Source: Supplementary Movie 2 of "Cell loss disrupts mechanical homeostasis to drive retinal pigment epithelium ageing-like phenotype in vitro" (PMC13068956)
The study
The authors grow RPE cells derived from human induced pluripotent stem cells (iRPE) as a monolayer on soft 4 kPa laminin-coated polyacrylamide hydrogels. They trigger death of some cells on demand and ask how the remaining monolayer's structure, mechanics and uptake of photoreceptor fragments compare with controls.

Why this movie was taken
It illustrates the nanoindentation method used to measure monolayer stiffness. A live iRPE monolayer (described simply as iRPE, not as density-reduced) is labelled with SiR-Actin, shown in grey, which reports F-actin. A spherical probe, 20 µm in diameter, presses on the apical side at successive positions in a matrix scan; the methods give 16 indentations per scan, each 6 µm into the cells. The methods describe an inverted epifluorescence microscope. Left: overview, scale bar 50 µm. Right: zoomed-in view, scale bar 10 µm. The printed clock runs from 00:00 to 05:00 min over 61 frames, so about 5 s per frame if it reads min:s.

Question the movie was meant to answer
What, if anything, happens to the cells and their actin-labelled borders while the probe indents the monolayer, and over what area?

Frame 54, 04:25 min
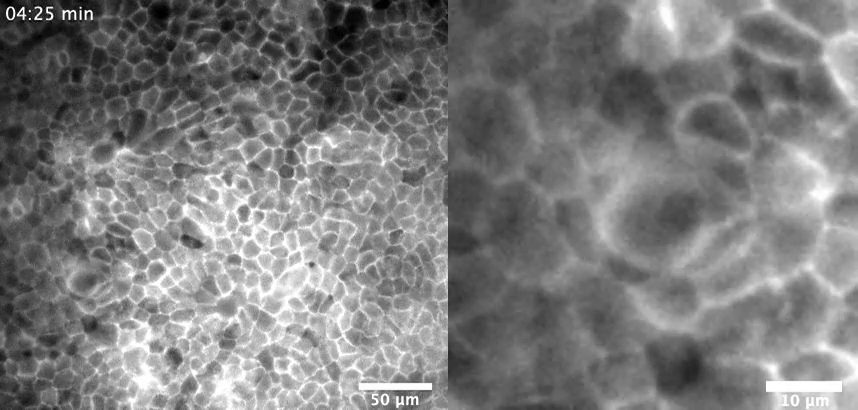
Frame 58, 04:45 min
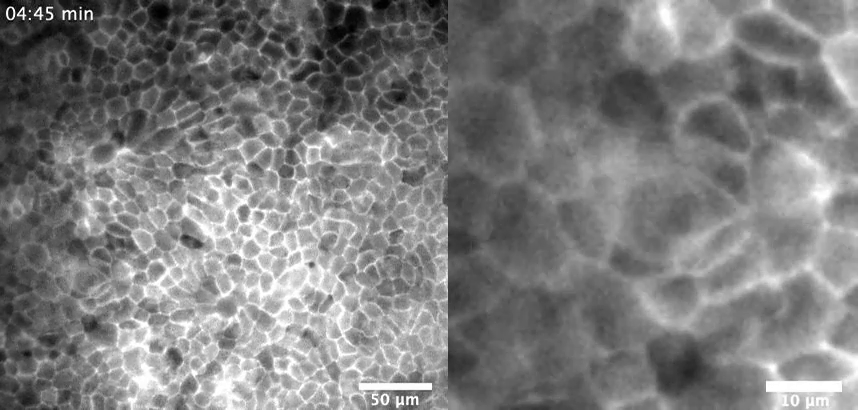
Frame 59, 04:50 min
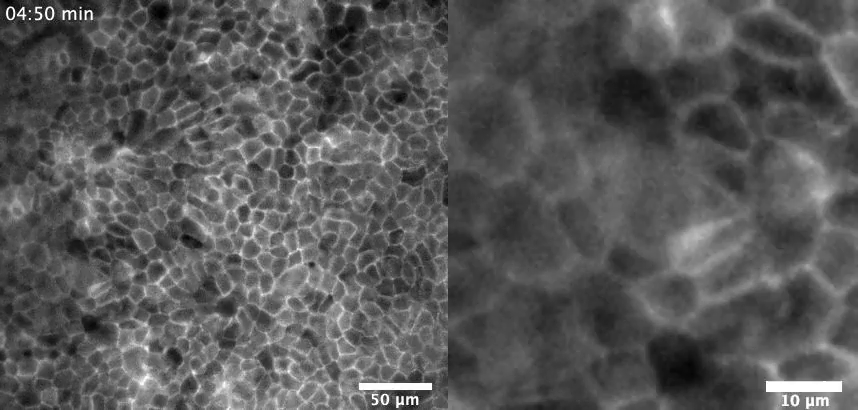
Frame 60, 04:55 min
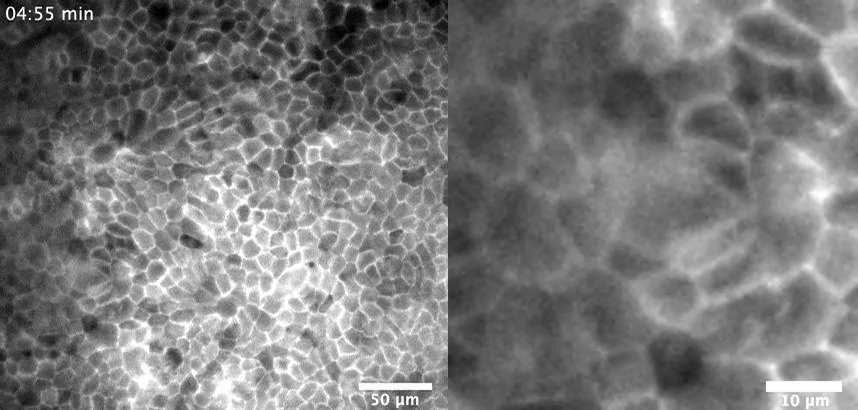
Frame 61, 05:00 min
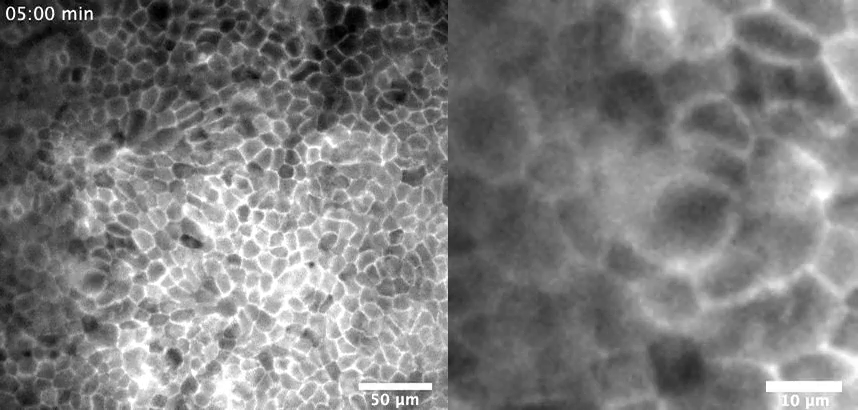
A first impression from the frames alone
Recovery may become less complete after overlapping presses. Seen: this cell is about 6.5 µm thick before the eighth press, about 2 µm during it, and only about 4 µm 10 s after most of the rebound. Its neighbours stay joined, and distant cells match their earlier outlines. After the first press the central mosaic was nearly restored. Inference: repeated loading of the same cells within 35 s may leave strain that outlasts the cycle, from viscoelastic cortex, displaced fluid or gel set. If so, later indentations in a dense matrix scan would not be independent stiffness samples. A focus shift at 04:15 may exaggerate the earlier thickness, and the probe may not have fully cleared.

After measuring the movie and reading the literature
Pressed cells partly rebound before next press
When a bead presses a retinal support-cell layer about every 36 seconds at sites about 2.5–4 µm apart, part of the imprint remains at the next rest frame for at least six of eight presses, and one cell squeezed twice regained its outline the first time but not, 5–10 seconds after release began, the second.

What this movie cannot say comes first: without probe force, height or a long rest, neither the cause nor the permanence of the effect can be tested, and the marked event concerns one cell after one press.

A 20 µm bead pushes repeatedly into a living RPE sheet. The first reader noticed a small cell that was wide before press 8, a sliver during it and only partly recovered afterwards. That is in the pixels: area 26, then 11–14, then 16 µm² in frames 52, 54–57 and 59, stable across nine segmentation settings. Distant outlines match between 52 and 59 (correlation 0.96), so the earlier refocus is not the cause.

'Less complete after overlapping presses' is not established. I measured how much of each press's image pattern remains at the next rest frame. Uncorrected values are 0.20–0.29, but the method shares a reference frame and is biased upwards. Against a null with the same bias, 6 of 8 presses stand clear, press 5 does not and press 1 is marginal; the six keep about 0.13–0.22. All 8 rest changes match their own press better than any other. The rise over presses is weak (p=0.09) and depends on the reference frame. The same cell, squeezed by press 7, returned to 26 µm² by frame 52, at almost the same frame phase as 59. Press 8 squeezed it harder; depth and geometry can explain the difference.

Neighbours do not support a general narrowing. Of two cells within 10 µm squeezed below 0.6 of their area, both stayed smaller (0.61, 0.70), but the segmentation gives such ratios in 3 of 20 distant cells, and the left neighbour was larger.

The bead had probably lifted at frame 59: the image dims as in other cycles, and the residual fits the old site, not the next (0.24 v 0.08). Light contact or adhesion remains possible, since frame 53, in apparent shallow contact, shows the same cell area. Frame 60 already carries the next press.

The scan geometry is the useful by-product. Pits step by 2.4–4 µm, against a contact about 10 µm wide. Curves in this scan overlap in space and may be coupled; an effect on stiffness is untested. Published figures plot monolayer or experiment averages, so presses are not treated as replicates there.

Recovery over seconds and incomplete recovery after cyclic load are known elsewhere. Ordinary viscoelastic or poroelastic lag is the likeliest reading, by inference. Only a direct view in one RPE movie is new. A force-synchronised recording with one site pressed repeatedly and another given long rests would decide.

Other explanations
1) Bead still in light contact or adhering at 59. For: frame 53, read as shallow contact, has the same S area (17 v 16 µm²). Against: the dim phase, the old-site match, and a lift is expected between sites. No force record. About 22%.
2) Next press already beginning. At 59 its component is 0.08; at 60 it is 0.36 with old 0.27, so 60 is not a recovery point. About 5%.
3) Focus, display scaling or analysis bias. Shared-reference bias is real, explains press 5 and perhaps press 1, and inflated my first null. It does not explain 6 presses or the S outline. About 8%.
4) Cumulative strain from repeated loading (first reader's version). For: press 8 is highest uncorrected; optical-flow residual/load ratio is 0.48 and 0.52 for presses 7–8 against 0.37–0.44 before. Against: p=0.09; with the previous rest as load reference press 8 is 0.22, below press 5 (0.26) and press 6 (0.23); the press 7 flow has a raised far floor; S recovered after press 7; squeeze depth and geometry changed too. About 10%.

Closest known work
Nearest: PMC9815655 (opened, passages), cyclic compression of SKOV-3 cells with live actin; it cites incomplete shape recovery after cyclic tension and full recovery of breast epithelial cells after cyclic compression. Same: repeated load, actin-imaged shape, recovery asked. Differs: pistons, cancer cells, 24 h recovery. PMC9395404 (opened, passages): MDCK indentation-retraction, power-law, relaxation over seconds; differs: force curves, no outlines after unloading. PMC6453879 (opened, passages): AFM with actin imaging during indentation, names residual damage as checkable; differs: isolated cells. PMC11222240 (opened, passages): AFM of hPSC-RPE, viscoelastic effects thought insignificant for modulus; differs: sharp tip, 0.3–0.5 µm depth. Left as new: only a direct view, in one RPE movie, of imprint remaining between closely spaced presses.

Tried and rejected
My first claim of residual in 8 of 8 presses used a null without the shared reference frame; the matched null cuts it to 6 of 8. Ridge-to-ridge thickness of S was noisy and at odds with area in some frames (8.4 µm at 45–46, above rest frames). The left neighbour did not segment in haze and in the later count is larger, not smaller, at 59 than 52 (1.29), against general narrowing of neighbours. Cells at 8.4 and 8.5 µm were at 1.03 and 1.11. Optical flow has a 0.2–0.45 µm far floor. Second-rest components of 0.25–0.47 without clear decay share the reference bias and collinear patterns, so no permanence claim. Small-window projection at S: -0.05 after press 7, 0.42 after press 8; uninterpretable for presses 3–5. Searches 19, 25–27, 30–33 found no paper with this exact observation.

